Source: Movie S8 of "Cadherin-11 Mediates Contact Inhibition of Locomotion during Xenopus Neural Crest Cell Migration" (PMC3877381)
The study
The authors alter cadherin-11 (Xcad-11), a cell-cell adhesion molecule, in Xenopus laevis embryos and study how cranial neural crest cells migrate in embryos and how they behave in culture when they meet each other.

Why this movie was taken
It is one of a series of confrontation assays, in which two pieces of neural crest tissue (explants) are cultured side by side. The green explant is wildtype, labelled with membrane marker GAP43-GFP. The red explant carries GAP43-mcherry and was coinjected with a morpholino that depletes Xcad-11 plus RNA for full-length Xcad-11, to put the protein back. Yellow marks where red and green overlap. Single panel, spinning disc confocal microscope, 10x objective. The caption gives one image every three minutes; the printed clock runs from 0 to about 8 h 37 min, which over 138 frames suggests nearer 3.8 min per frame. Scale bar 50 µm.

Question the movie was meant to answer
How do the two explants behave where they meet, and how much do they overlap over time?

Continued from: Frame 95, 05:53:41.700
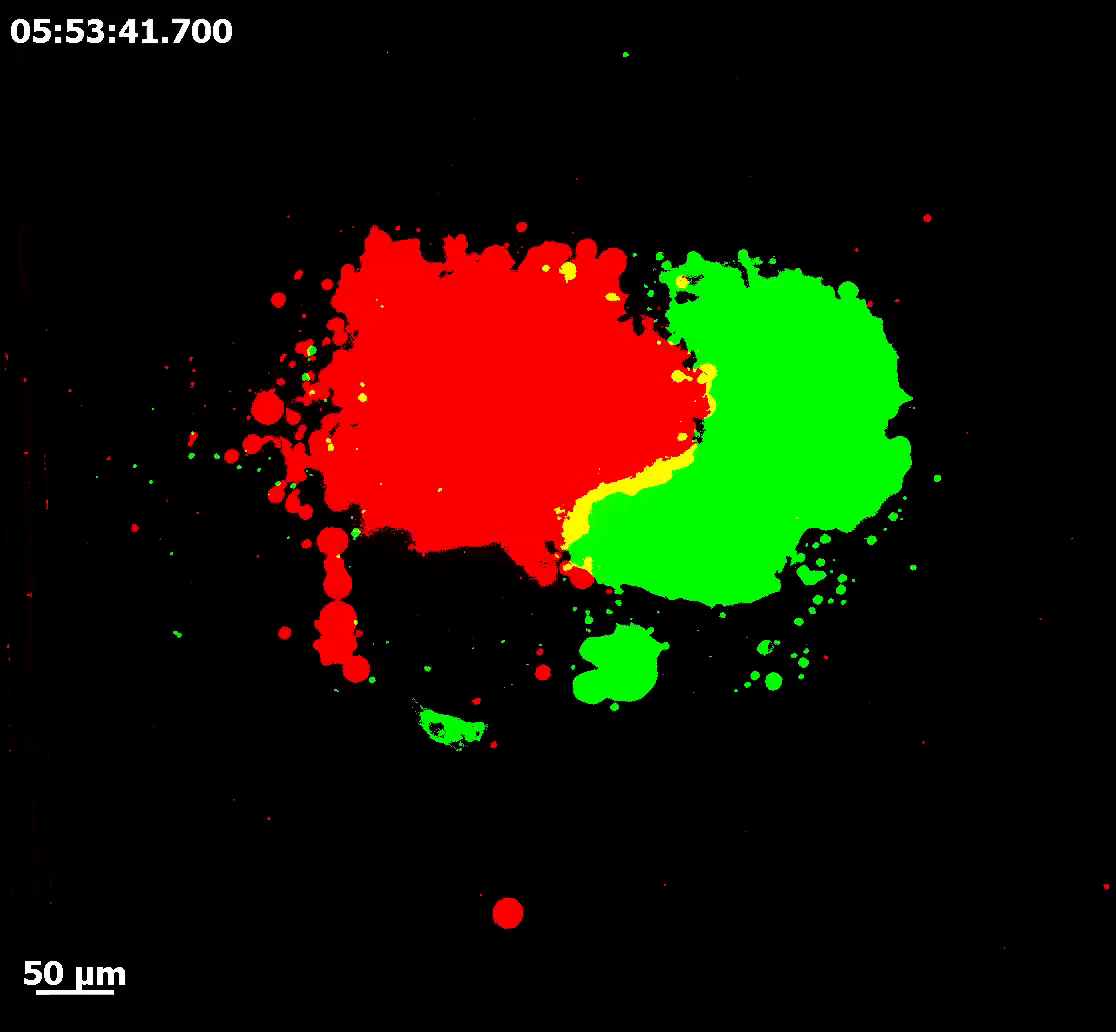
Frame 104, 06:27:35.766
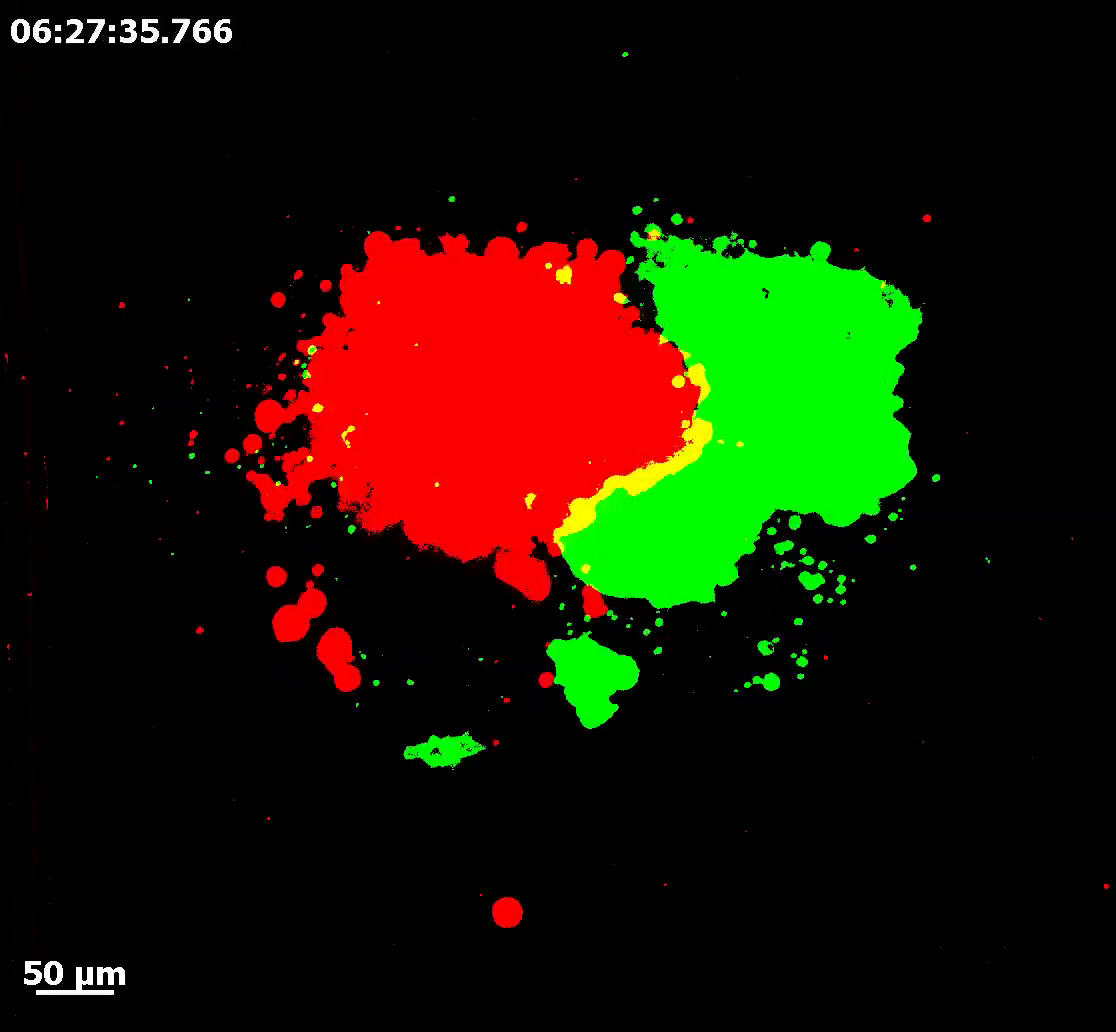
The sheets hold their border while the cells at their free edges begin to move outward. Overlap becomes nearly continuous around the bend in the border but averages only about 9 µm wide. Rescued and wildtype cells thus remain in stable contact without mixing, consistent with mutual recognition, though adhesion alone could also hold the line.

The wildtype sheet reverses its earlier outer retraction. Its upper outer corner advances about 20–25 µm, mostly after 6:08, and turns angular and patchy, probably as thin leading cells regain traction. Its lower outer flank recedes by a similar distance, so the sheet reshapes more than it expands.

Cells that had bulged from the rescued margin now leave the sheet: one is free by 6:01 beside the wildtype margin, and another separates by 6:16, then regains contact. The marginal chain breaks into small groups, while the outer flank advances 15–20 µm. Dispersal from the rescued explant has therefore begun, as single cells before the whole sheet.

The detached wildtype cluster drifts about 20 µm and reshapes; the lone cell stays flattened but travels less.

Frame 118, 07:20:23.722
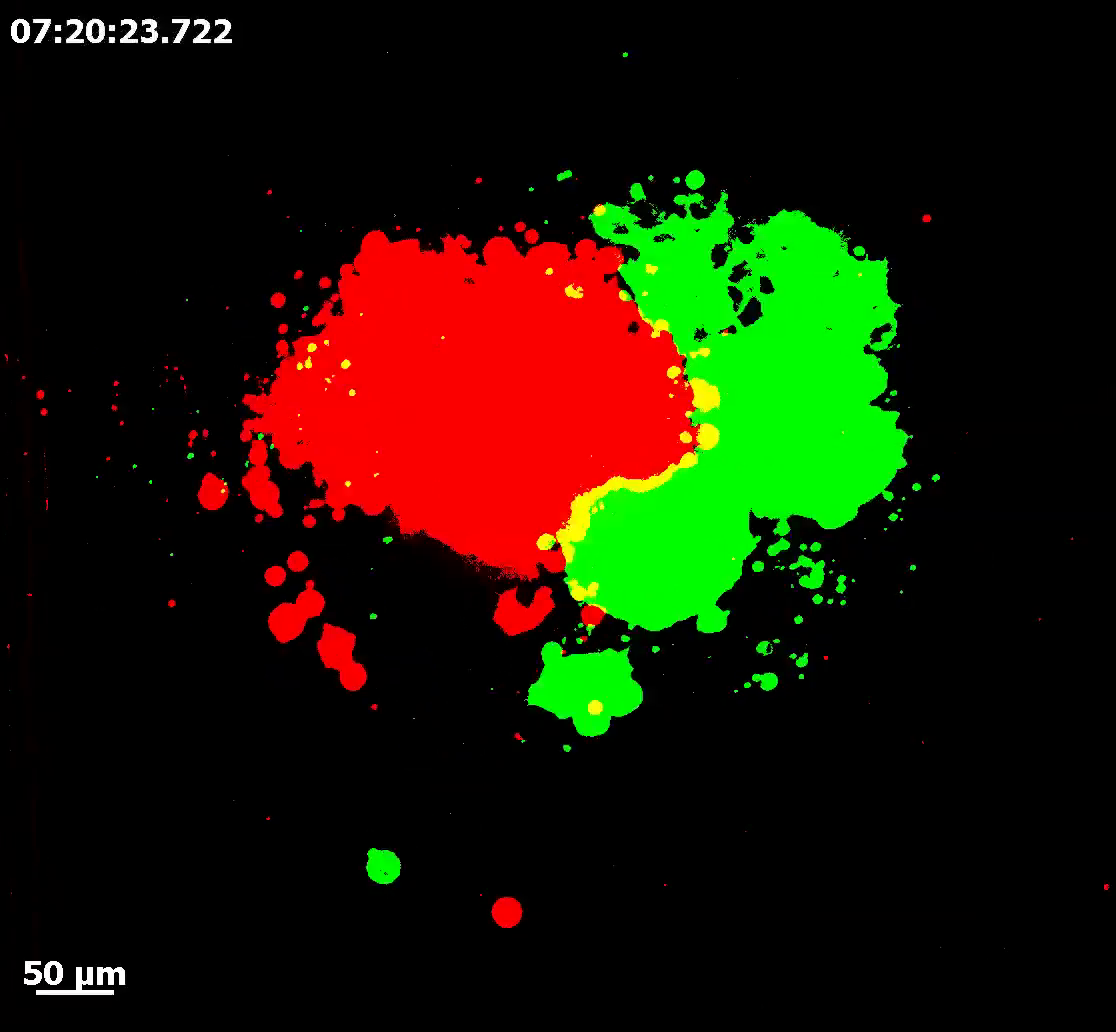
The wildtype sheet now loosens internally. After 6:46 gaps open in its upper part, reaching 10–12 µm across, while the upper margin advances 25–30 µm. Outward traction is probably stretching or parting cell-cell contacts, an early step toward dispersal, although thin cells falling below threshold could also leave holes. Its outer corner retracts after 6:46, so protrusion remains local.

The upper wildtype corner reaches the rescued tissue by about 6:54, but contact stays thin. A wider overlap at the lower corner near 6:35 is gone by 6:46, and the lower band narrows to about 7–10 µm. Two round overlapping bodies, each about 15–20 µm, appear at the bend; they are probably single rescued cells above or below wildtype cells, like the round cell seen there earlier, so mixing stays at the edge.

The rescued outer flank advances 15–25 µm and takes in loose cells, while a lower cell detaches. The lone wildtype cell crawls about 80 µm away, then rounds and stalls after 7:01. The detached cluster spreads, briefly touches its old sheet near 7:00, and acquires a small mCherry body, perhaps a fragment.

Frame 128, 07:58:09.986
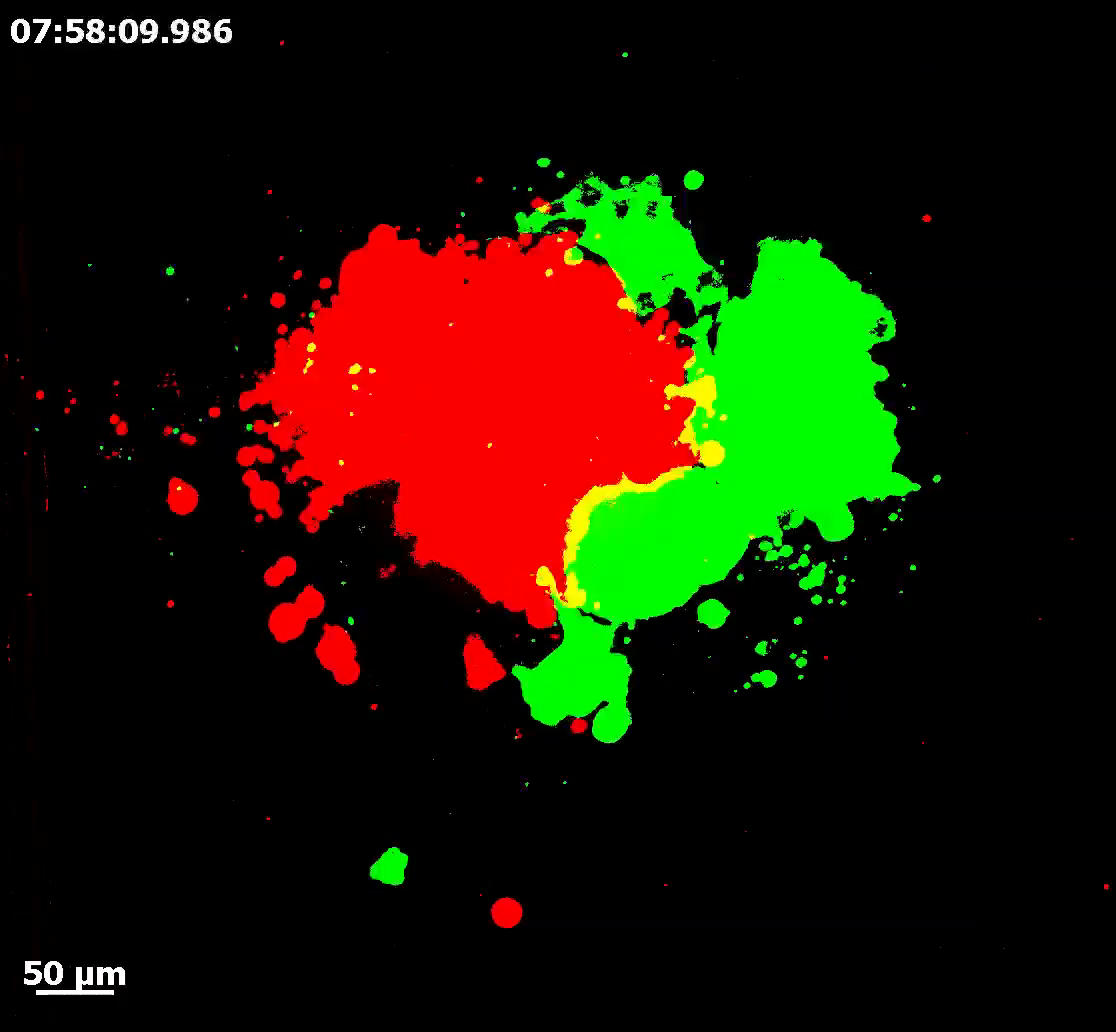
The wildtype sheet is splitting into lobes, probably because cells crawling in different directions strain their mutual adhesions until some contacts give way. The earlier holes merge, and by 7:43 the upper lobe parts from the main sheet in the visible signal; a thin bridge rejoins them by 7:58, so the break is not final. The lobe's leading tip advances about 45 µm around the rescued explant's upper corner. A second cleft cuts inward from the outer flank after 7:31 and nearly frees the lower lobe by 7:50, but has closed by 7:58. The detached cluster also rejoins the lower corner by about 7:46, so these cells can still re-adhere.

Despite this reshaping, the lower overlap stays about 7–15 µm wide. One overlapping body at the bend becomes irregular and contacts the rescued edge, with no deeper mixing.

The rescued lower corner advances about 30 µm, and a free cell elongates and crawls about 40 µm away. A notch opens in its outer lower flank after 7:50; faint mCherry signal lingers in part of it, so some cells have probably thinned or left focus rather than all retracting. The cluster's mCherry body moves to its edge, so it was probably surface-bound, not engulfed.

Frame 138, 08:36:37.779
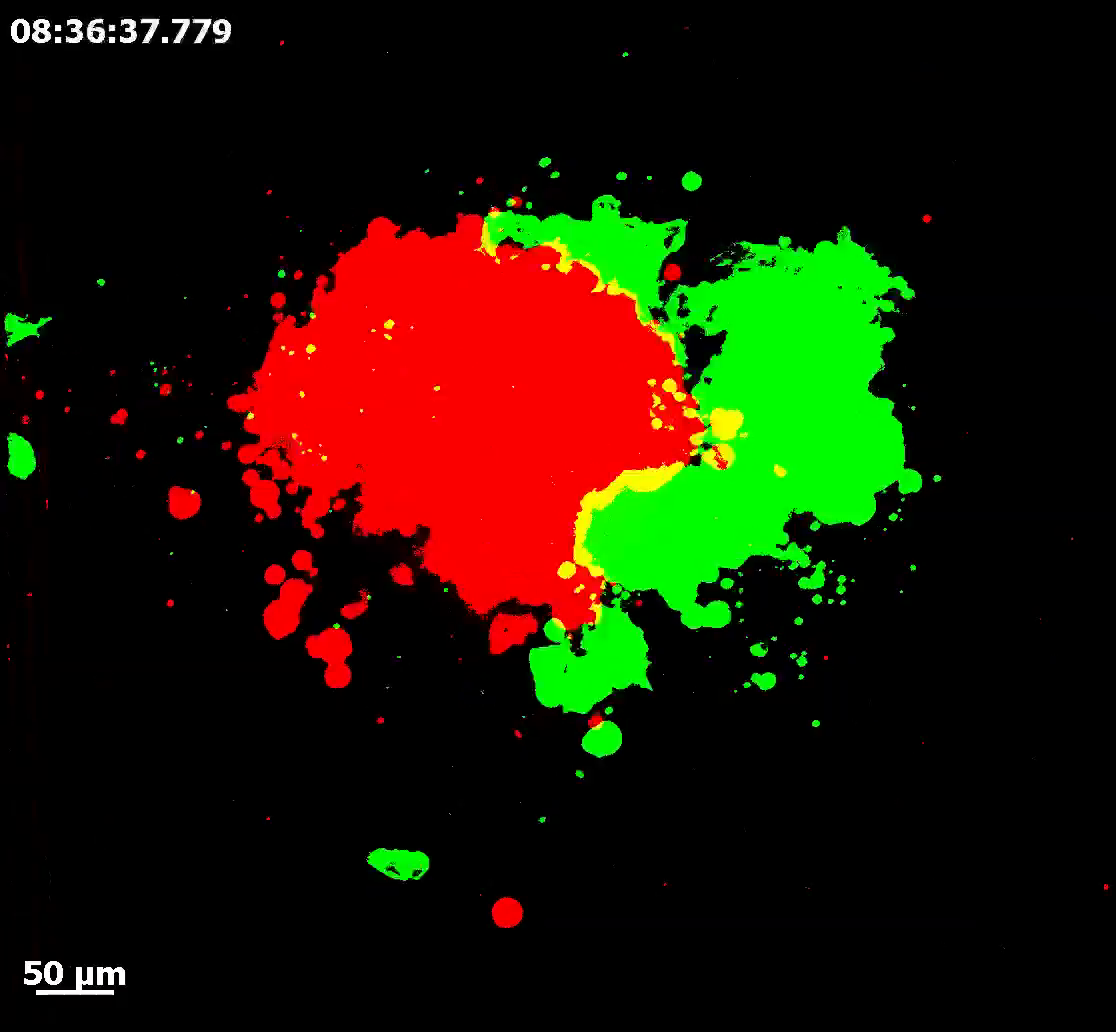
The two tissues end the movie pressed together but not mixed. The upper wildtype lobe crawls another 25 µm or so around the rescued explant and flattens against it, yet their overlap stays at most about 10 µm wide. The lobe briefly closes up with its parent sheet near 8:17, then gaps reopen, leaving only a narrow link, so traction and re-adhesion still compete.

At the lower corner, an overlap wedge at 8:17 is lost by 8:25 as the wildtype edge recedes 20–25 µm and rescued cells take the space. Such reversals fit contact-triggered retraction, though tissue tension could do the same. The detached cluster separates again by 8:06, then meets the rescued corner. Small overlapping bodies on both sides of the bend include one about 50 µm inside the wildtype tissue, small enough to be a fragment.

The rescued notch deepens until about 8:10 and largely refills by 8:29, so that loss was reversible. The lone wildtype cell flattens and elongates in place, while two other GAP43-GFP cells enter from outside the field. Overlap now covers about 8% of the wildtype explant, as low as in the study's wildtype pairing and far below its depleted pairing, so restored Xcad-11 is compatible with border recognition, though from one pair.

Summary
Cranial neural crest cells migrate as a sheet that balances traction on the matrix, cell-cell adhesion and, as known from other work (PMC4552721), contact inhibition of locomotion, in which colliding cells move away from each other. Here a wildtype explant and an Xcad-11-depleted, Xcad-11-restored explant start just touching. The wildtype sheet spreads first, gaining about 70% in area by 1:41, and sheds crawling cells from about 1:00. Border contact shrinks to about 70 µm by 2:49, then returns along nearly the whole interface by 5:19, so the tissues neither separate for good nor invade. Brief overlaps near 2:19 and 3:49, and a touch at the upper border from 3:15 to 3:38, all reverse, consistent with retraction at contact. The rescued sheet moves its border edge 20–25 µm in the first 49 minutes, but its free margins hardly spread until about 6:00, when its outer flank advances and cells leave it. From 6:46 gaps open in the wildtype sheet, probably because traction outpaces adhesion, and its upper lobe parts briefly at 7:43 and crawls around the rescued explant until the end at 8:37, still without deep mixing.

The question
The explants meet, partly separate, re-establish contact and finally lie along each other, but stay distinct. Overlap remains a strip averaging 4–9 µm and locally about 15 µm wide, roughly a cell or less. Its total area grows about eightfold, mainly because the border lengthens from about 90 µm to about 400 µm in interrupted segments. Only small bodies lie deeper. Overlap covers 2% of the smaller explant at the start and 8% at the end. Measured the same way in the companion movies, two wildtype explants go from 4% to 11% in 5 h, a depleted partner from 13% to 61% in under 4 h, and a depleted partner given dominant-negative Xcad-11 from 15% to about 33% in 10 h. The restored explant therefore behaves like wildtype, as expected of a rescue, with the limits of one pair each and unequal starting overlap. The movie only partly shows that contact inhibition is responsible, because thresholded signal hides protrusions and adhesion or tension could also hold a border.

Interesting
1. The wildtype lobe follows the rescued margin from about 7:20 to 8:37 although free space is available. The rescued tissue may guide or attract it, through adhesion or a secreted cue; neural crest cells are known to attract each other through C3a (PMC3272547). Chance is possible. Confidence is low. Replicates with a gap between explants, and blocking the C3a receptor, would test this.

2. The rescued sheet's free margins spread hours later than the wildtype one. Xcad-11 also sits in focal adhesions, and excess raises adhesion above wildtype levels (PMC4786774), so its injected level could slow spreading; explant size or attachment could explain it too. One wildtype explant in the companion wildtype pairing also gained little net area in 5 h, so ordinary variation may be enough. Confidence is low. Measuring Xcad-11 levels and spreading of single explants across RNA doses would help.

3. Small labelled bodies appear on or within the partner tissue, such as the GFP body on the rescued corner from 3:23, which appeared as a wildtype bulge touching there vanished, and the round bodies at the bend by 7:20. The first is probably a torn-off fragment and the second single rescued cells, but debris or engulfment remain possible. Confocal z-stacks with nuclear, apoptotic and lysosomal markers would distinguish these.

